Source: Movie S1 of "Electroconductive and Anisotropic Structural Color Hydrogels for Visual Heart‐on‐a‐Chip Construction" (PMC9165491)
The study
The authors make a hydrogel film with a structural-color layer of silica nanoparticles on one face and, on the other, super-aligned carbon nanotube sheets (SACNTs, electrically conductive) covered with methacrylated gelatin (GelMA). They seed heart muscle cells on the GelMA/SACNT face and test the film as the sensing part of a heart-on-a-chip.

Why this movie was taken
It compares contraction of primary cardiomyocytes from neonatal (1–2 day) Sprague–Dawley rats on two substrates, shown one after the other: first half, hydrogel without SACNTs; second half, hydrogel with SACNTs. The movie opens with a title card naming the first condition; the microscope image then sits in a black surround. It appears to be plain transmitted-light imaging, with no fluorescent marker described. The number of SACNT layers is not stated for the movie; the text cites it when discussing four layers. Culture day, frame interval, playback speed and scale are not given.

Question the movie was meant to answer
How do cardiomyocytes beat across the field on a substrate without SACNTs, and on one with SACNTs?

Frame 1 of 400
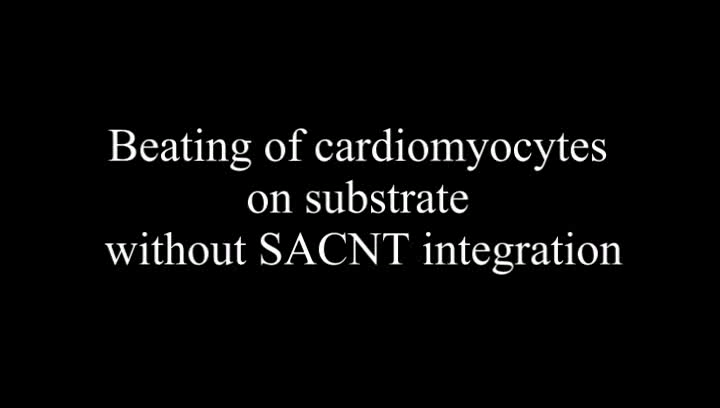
Neonatal rat heart muscle cells, taken 1–2 days after birth, are the working parts here, probably mixed with some cardiac fibroblasts, as primary isolates usually are. In culture such cells commonly beat without a nerve or pacing: a spontaneously depolarising cell fires, calcium enters through L-type channels and triggers more release from the sarcoplasmic reticulum, and myosin pulls on actin until calcium is pumped away and the cell relaxes. Gap junctions, largely connexin 43, pass the depolarisation to neighbours, so a well-connected layer contracts nearly together, while poorly joined clusters keep their own rhythms. The cells grip the gelatin matrix through integrins, so the substrate can shape their alignment and contact.

The experiment asks whether aligned, conductive nanotubes beneath the gelatin change how beating is shared across the field. They could act by guiding cells into end-to-end contact, by promoting junction formation, or perhaps by electrically bridging separated cells; a beating movie alone cannot separate these.

No cells are visible yet. The title card only announces the substrate without SACNTs, the baseline in which coordination must come from the cells' own contacts, so their rhythm, synchrony and organisation remain unknown.

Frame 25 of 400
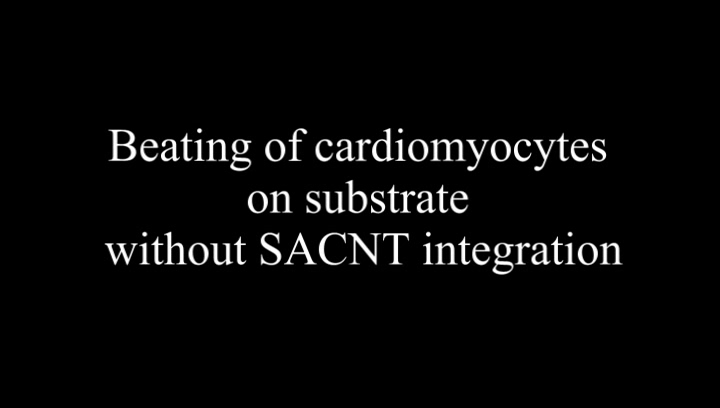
The cardiomyocytes have still not come into view: the title card for the substrate without SACNTs holds unchanged through this interval, so it says nothing about whether the cells beat, how fast, or how well they are joined. No pause or quiescence should be read into it, because the culture simply is not being shown.

When the culture appears, the informative comparison will be timing between separate regions. Patches that shorten together would fit electrical coupling across the field, though cells can also be tugged passively by a contracting neighbour through the shared gel. Patches that keep different rhythms would point to gaps in coupling, perhaps from sparse contacts or intervening non-muscle cells.

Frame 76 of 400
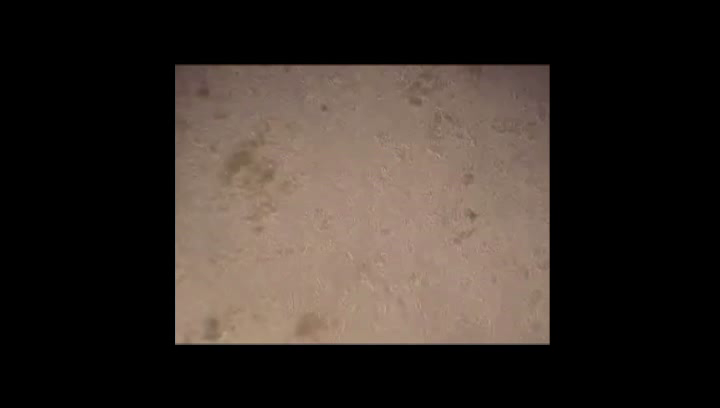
The heart muscle culture on the nanotube-free gel is now in view. Its cells have settled as a thin, low-contrast layer, with faint refractile edges scattered over much of the field. These edges show no obvious common direction, as expected if plain gelatin offers adhesion sites but no directional cue, although individual cell outlines are too indistinct to measure alignment or tell myocytes from fibroblasts.

Several darker, blurred clumps are probably multicellular aggregates rising above the layer, or dead cells and tissue remnants from the isolation. If they contain living myocytes, those cells could be tightly coupled within a clump yet poorly joined to the next one, because the thin stretches between might be gaps or non-muscle cells that conduct weakly.

This is the first view of the culture, so there is no earlier cell position to compare with: contraction, rate and synchrony cannot yet be judged.

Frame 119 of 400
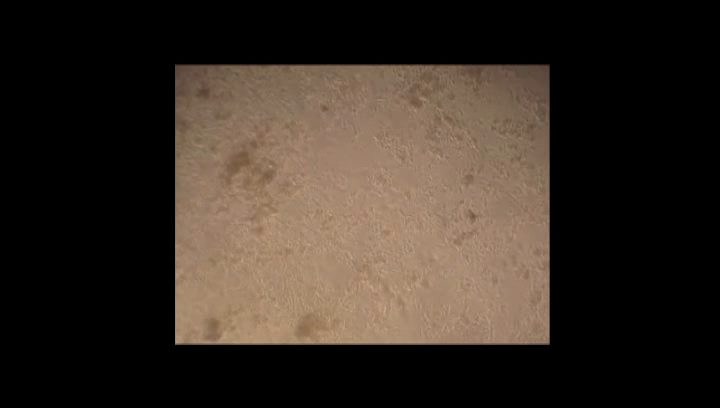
The heart muscle layer on plain gel is beating, with twitches so small that they are easy to miss. It is already displaced when the view opens and slides back by about frame 81, then cells across much of the field shift together near frames 94 and 109 and return each time. Even where the motion is largest it is only about 0.3% of the field's width. Amplitude differs from place to place, which favours tissue being pulled by myocytes over a jolt to the stage.

The large clump is contractile: cells around it are drawn toward it from all sides, by about 1.5% locally, and then let go. It fires late, about five frames after the surrounding layer in the first of these two beats and about three in the next. A lag that changes between beats suggests that the clump is only loosely coupled to the layer, perhaps with a pacemaker of its own. In other work, fibroblasts lying between myocyte groups slowed conduction and let synchrony lapse for a time [PMC3123623]; smoother areas here could hold such cells, or be bare gel.

Fine cell edges run roughly parallel in places, with no single direction shared across the field. Local order of this kind is common in crowded cultures and needs no cue from the gel.

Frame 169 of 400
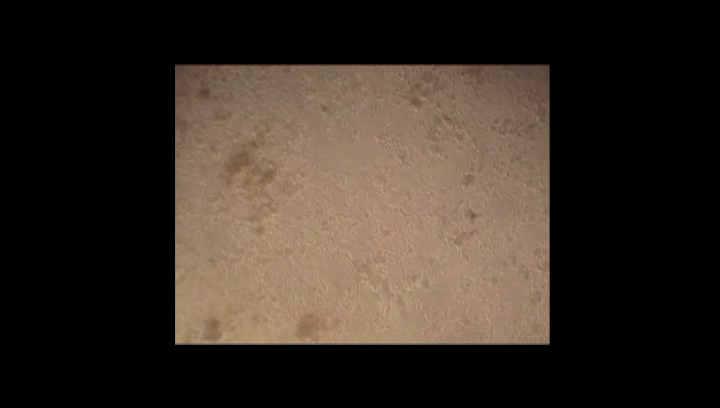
The heart muscle layer on plain gel keeps up its small, rhythmic beat, with twitches near frames 124, 139 and 157. Each lasts about five or six frames and is followed by a return to the same resting place, as expected if calcium is released and cleared in every cycle and the gel supplies the recoil. The spacing is 15 frames and then about 19, so the rhythm is steady but not rigid.

The large clump again draws in the cells around it at every beat. It now follows the layer much more closely, by about two frames and then by one or less, because its own recent intervals of about 13–14 frames have been shorter than the layer's 15. This drift looks like two neighbouring pacemakers with slightly different rates, partly locked together; a change in conduction between them could look similar, and no voltage signal is available to decide.

The cells shorten little because they are probably held by integrin anchorage and by neighbours, much as a muscle develops tension when its ends are fixed. Small movement therefore does not show that these myocytes are weak.

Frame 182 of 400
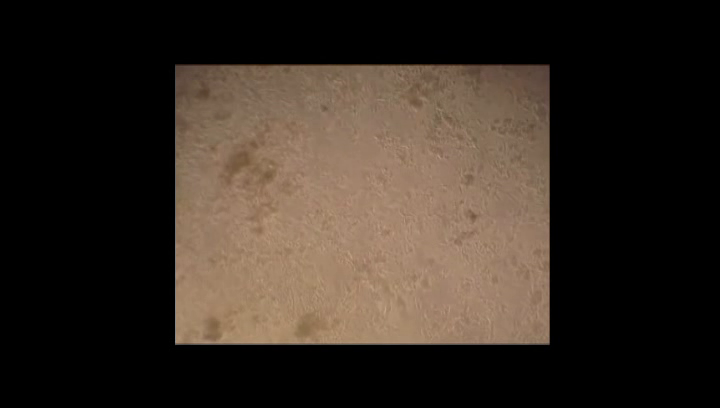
The heart muscle layer on plain gel makes one more small twitch in this interval, strongest near frame 173, about 16 frames after the last, and is back near rest a few frames later. The cells near the upper margin move most, while those elsewhere follow with smaller shifts, so the pull is shared but unequal.

The large clump has fallen behind again: cells beside it are drawn inward about four frames after the layer moves, near frame 177, and have recoiled by the end. After nearly coinciding in the previous beats, this renewed delay suggests that the clump is reached by slow or intermittent conduction, or is firing for itself and being reset. The layer can also tug the clump passively through the gel, but a passive tug would not arrive with such a variable delay.

This is therefore a beating culture with one dominant rhythm and imperfect local coordination, rather than a silent one. If playback is real time at an ordinary 25 frames per second, which is not stated, the rate would be about 90 per minute; neonatal rat cardiomyocytes in another study averaged about 129 per minute [PMC3440323].

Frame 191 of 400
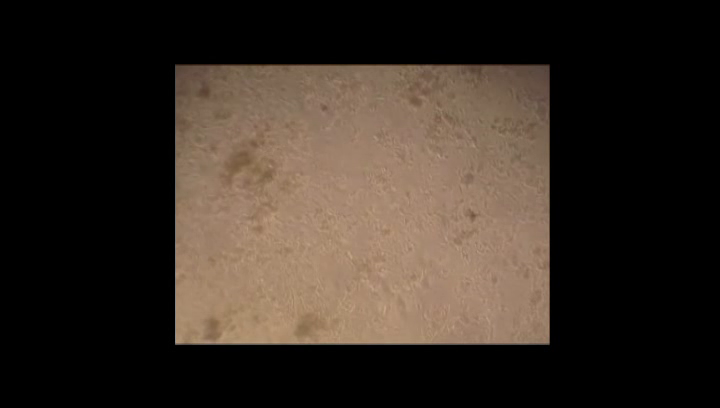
The heart muscle layer on plain gel rests and then begins another beat, with the shift starting around frame 187 and reaching its greatest size near frame 190. The spacing from the last beat is again about 16 to 17 frames, so the dominant rhythm holds. The softening of fine texture is loss of video detail, not cells relaxing.

The large clump trails once more: the cells beside it have only begun to be drawn inward as the interval ends, about three frames behind the layer. Two successive late arrivals make a stable delay along a slow path possible, although the lag was much shorter a few beats ago.

Spontaneous pacemaking somewhere in or beyond the field, passed on through gap junctions, is the likely source of the repetition. Displacement alone cannot show where it starts, because the region that moves first or most is not necessarily the one that fires first.

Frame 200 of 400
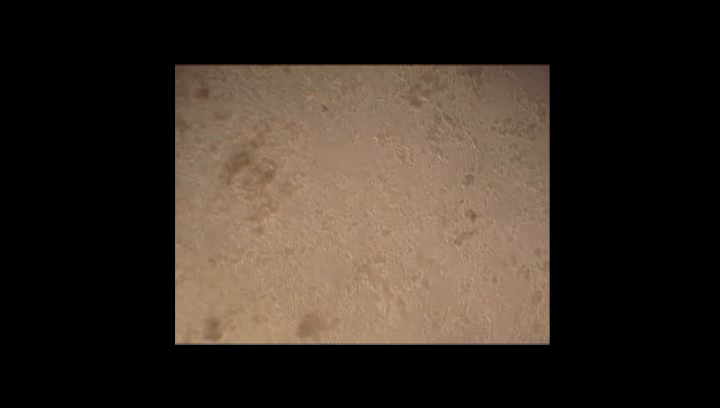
The large clump on plain gel completes its contraction after the surrounding layer has already begun to relax. Cells next to it are pulled inward near frame 194, then recoil within a few frames, while the rest of the layer slides back to its resting place from about frame 192 and lies still to the end. The clump's clearer centre and sharper rim appear after the pull, in step with a change of tint and fine texture across the image, so that lasting change is refreshed video detail and not contraction.

The inward pull from several sides shows that living, contracting myocytes probably lie in or beneath the clump, so it is not simply dead tissue. Its delay indicates weaker or slower coupling than elsewhere.

The plain-gel baseline is thus a spontaneously active layer: small twitches at one dominant rhythm, about 16 frames apart, plus at least one group whose timing wanders by zero to five frames relative to the rest.

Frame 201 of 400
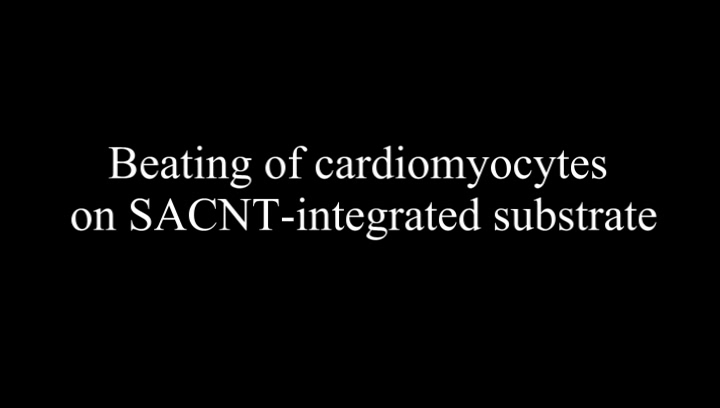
The heart muscle cells on plain gel leave view after a run of small, repeated twitches, and the title card now announces those on the nanotube-containing substrate. This is presumably a separate culture rather than the same cells after treatment, so cell density, culture age and the proportion of fibroblasts could differ along with the substrate.

If the nanotube sheet guides the cells, probably through texture or stiffness transmitted through the thin gelatin, myocytes should lie along a shared axis and shorten mainly along it. If it mainly improves electrical coupling, distant groups should contract together without the wandering lag seen around the plain-gel clump, even where order is poor. Stronger movement alone would show neither: healthier or more mature myocytes, with better-organised sarcomeres and calcium handling, would also pull harder, and a looser film would move further under the same force.

No cells are shown yet, so nothing can be said about their beating.

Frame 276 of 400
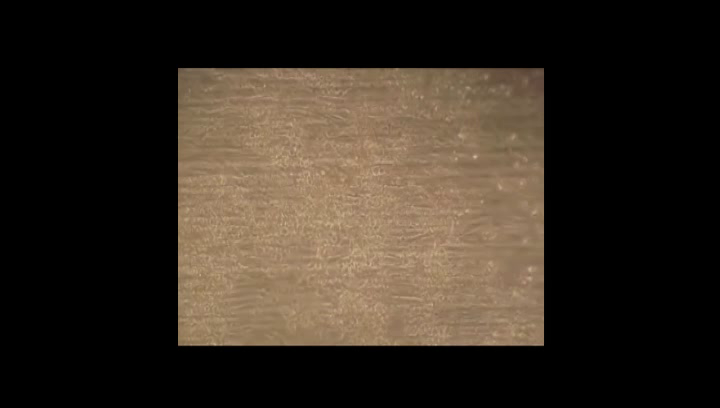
The heart muscle culture on the nanotube-containing gel is now in view, and it has what the plain-gel layer lacked: a single axis shared across the field. Fine, nearly parallel lines run from one side to the other, with patches of granular, cell-like texture among them. In other systems, cardiomyocytes on fibrous or grooved surfaces line up because integrin adhesions and actin bundles stabilise along the ridges, and sarcomeres then assemble along the same direction. That probably applies here, but the carbon nanotube bundles are themselves aligned and could make many of these lines, so the cells' own alignment is not yet shown.

Rounded, bright bodies at one margin are probably loosely attached or dead cells. The large dark clumps of the plain-gel culture are absent, which could reflect better spreading or simply different seeding.

With only one view of this culture, contraction and synchrony cannot yet be judged.

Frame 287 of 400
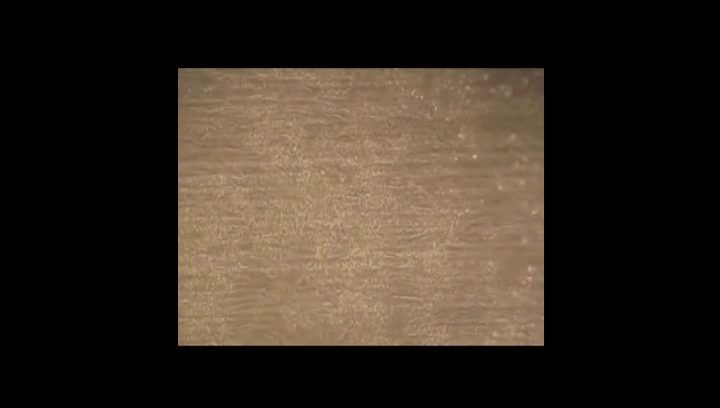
The heart muscle culture on the nanotube gel makes its first visible beat. The whole visible layer starts to shift at about frame 279, is furthest displaced at 280, is back near its starting place by 283 and then stays still. All regions start within about one frame of each other. The stroke is oblique, with roughly two parts across the shared axis for every three along it, and carries tissue toward the margin with the rounded bodies. It averages about 1.5% of the field's width, around ten times the typical twitch on plain gel.

Most of this is the layer moving as a whole, but displacement falls steadily toward that margin, so tissue in view is also being compressed: about 0.7% along the axis and 0.5% across it. That gradient favours contraction over a jolt to the stage. The strongest pull may lie at or beyond the margin, and the rounded bodies probably ride passively.

The quick stroke and full return fit one twitch: calcium lets myosin engage actin, then reuptake and extrusion release it, while the stretched gel and adhesions restore length. Shared timing fits electrically coupled myocytes, but a soft film can be dragged by a few strong ones, so synchrony is supported, not proven. A single beat gives no rate.

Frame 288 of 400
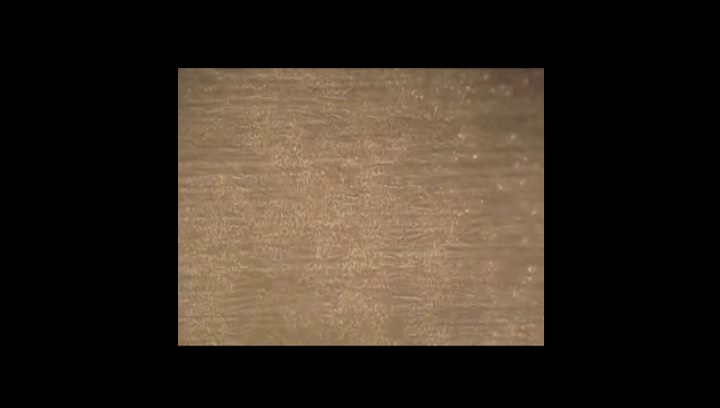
The heart muscle layer on the nanotube gel stays at rest after its first beat. The rounded bodies near the margin keep their positions and spacing, and the aligned lines stay put. The small changes in fine texture and tint come without displacement, so they reflect refreshed video detail rather than a new twitch.

The hold suggests the recoil had finished, with no slow residual creep resolvable, as expected if calcium has been cleared enough for myosin to let go. During such a pause, spontaneously active neonatal myocytes typically drift back toward firing threshold, through pacemaker-type currents and calcium cycling, until one triggers the next beat; none of that electrical activity is visible here.

This is only one frame step, so it cannot show how long the pause lasts. Rate and regularity need a second beat, and the evidence for shared contraction still rests on the first.

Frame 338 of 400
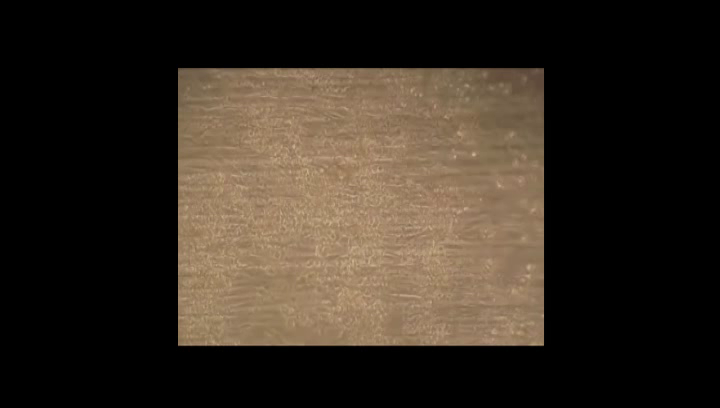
The heart muscle layer on the nanotube gel beats again. It starts to move at about frame 310, is furthest displaced at 312 and is back by 316, with all regions moving within a frame of one another. The direction, size and gradient repeat the first beat: an oblique stroke toward the margin with the rounded bodies, larger at the far side, with about 0.7% shortening along the axis. Afterward the layer slightly overshoots its resting place and settles over several frames, as expected from elastic recoil of gel and adhesions.

The whole view also steps back evenly around frames 293–294, opposite to the contraction. Because every region moves by the same amount, with no shortening, and the earlier position was the same before and after the first beat, this looks like the film settling or a small shift of the view rather than a twitch or late relaxation.

The repeated pattern suggests that the same contractile region is recruited through the same attachments. The two beats lie 32 frames apart, about 1.3 seconds if playback is real time at 25 frames per second, and twice the spacing on plain gel if both were played alike. One interval cannot test regularity, and passive dragging still limits any claim of electrical synchrony.

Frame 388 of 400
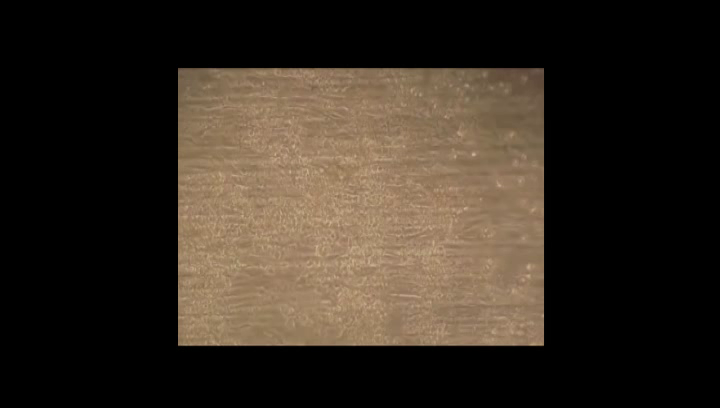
The heart muscle layer on the nanotube gel beats a third time midway through this interval. The rounded bodies, aligned lines and granular patches all start to shift at about frame 357, are furthest displaced at 360–361 and are back by about 364. The stroke again runs obliquely toward the margin with the rounded bodies, and the tissue is again compressed by about 0.7% along the axis. It is followed by a slight overshoot that settles over roughly ten frames, consistent with elastic recoil once calcium has fallen and myosin has let go.

This beat comes 48 frames after the last one, compared with 32 frames for the previous interval, so firing is spontaneous but uneven. Such cultures are known to vary from beat to beat, partly because contraction itself feeds back on electrical activity [PMC9541716]. A wandering pacemaker site would be another explanation; a second group firing out of turn is less likely, because nothing moves in the long rest.

The near-identical stroke each time suggests that the same muscle is recruited and pulls with similar force despite the different pauses. Electrical synchrony remains untested.

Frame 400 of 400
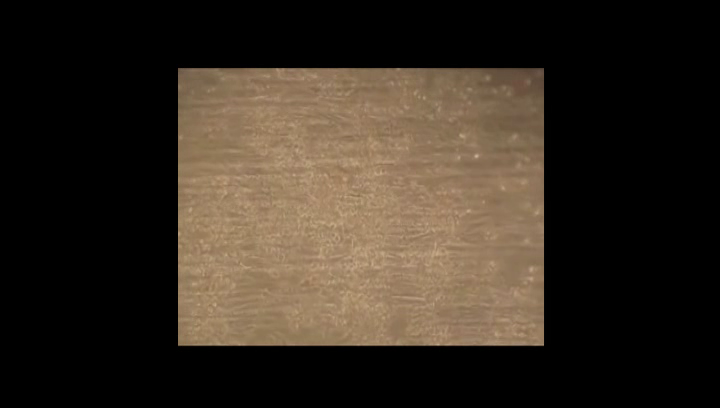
The heart muscle layer on the nanotube gel contracts for the fourth time just before the movie ends. After resting, the layer starts to shift at frame 396, is furthest displaced at 398–399 and has only begun to return at 400, so myosin is probably still partly engaged and calcium not fully cleared.

The movement covers the whole view and is larger in the interior and far side than near the margin with the rounded bodies, so those bodies are not its source. All regions move within about a frame of each other, in the same oblique direction as before, and tissue is again compressed by about 0.7% along the axis. Soft gel could transmit much of this passively.

This beat falls 38 frames after the last, following intervals of 32 and 48, so the rhythm is irregular and slower per frame than on plain gel. The cultures differ chiefly in pattern: here large, infrequent strokes carry the whole field together; on plain gel, small frequent twitches include a group that lags by varying amounts. The movie cannot assign that difference to nanotube alignment, conductivity, film attachment or cell condition.

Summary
Neonatal rat cardiomyocytes can beat without nerves: a firing cell admits calcium, myosin pulls on actin, gap junctions pass the depolarisation on, and calcium removal lets the cell relax. Integrins transmit the force to the gel, whose elasticity helps restore length. None of these molecules is visible here; the movie shows only movement.

On plain gel (frames 76–200), the layer had clumps and only local order. It beat with small twitches about 16 frames apart (near frames 94, 109, 124, 139, 157, 173 and 190, with another ending as the view opened). Cells around the large clump were drawn inward at each beat, but zero to five frames after the rest.

On nanotube gel (frames 276–400), one axis ran across the field. The whole visible layer moved together four times, peaking at frames 280, 312, 360 and 398–399, and returned each time except the last, when recoil had only begun. Times are frame numbers because playback speed is unknown.

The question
The movie answers this in outline. Without SACNTs, the cells beat weakly and fairly regularly (intervals 15–19 frames). Most of the field shared one rhythm, but the clump region's lag changed from beat to beat, so coordination was imperfect. With SACNTs, the cells made larger, less frequent strokes (intervals 32, 48 and 38 frames), about ten times the typical displacement on plain gel, and all regions moved within about one frame of each other. Most of that stroke carried the layer as a whole; compression within view was only about 0.7% along the axis and 0.5% across it. Soft gel could be dragged by a few strong cells, so shared motion supports but does not prove electrical synchrony. The cultures may also differ in density, age, health or film attachment, so the cause of the contrast is not isolated.

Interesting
1. The clump on plain gel drifts in timing: it trails the layer by about five frames, catches up to less than one, then falls behind again. Two partly locked pacemakers, or variable conduction across non-muscle cells, could do this. I am confident of the changing lag, unsure of the cause. Calcium or voltage imaging across the clump's edge would test it.

2. Bigger movement on nanotubes need not mean stronger cells. Cells around the plain-gel clump converged by about 1.5%, more than the average compression on nanotubes. The nanotube film may be freer to move, or be pulled from beyond the view. I am fairly sure of the measurements, unsure of the source. Traction maps with a wider field would separate active cells from dragged ones.

3. The nanotube culture beat more slowly and unevenly per frame than the plain one, if both were played alike. A wandering pacemaker, culture age or temperature could explain this. Three intervals are too few, so confidence is low. Longer recordings at known speed, with matched seeding, pacing and an aligned non-conductive control, would separate rhythm, guidance and conductivity.

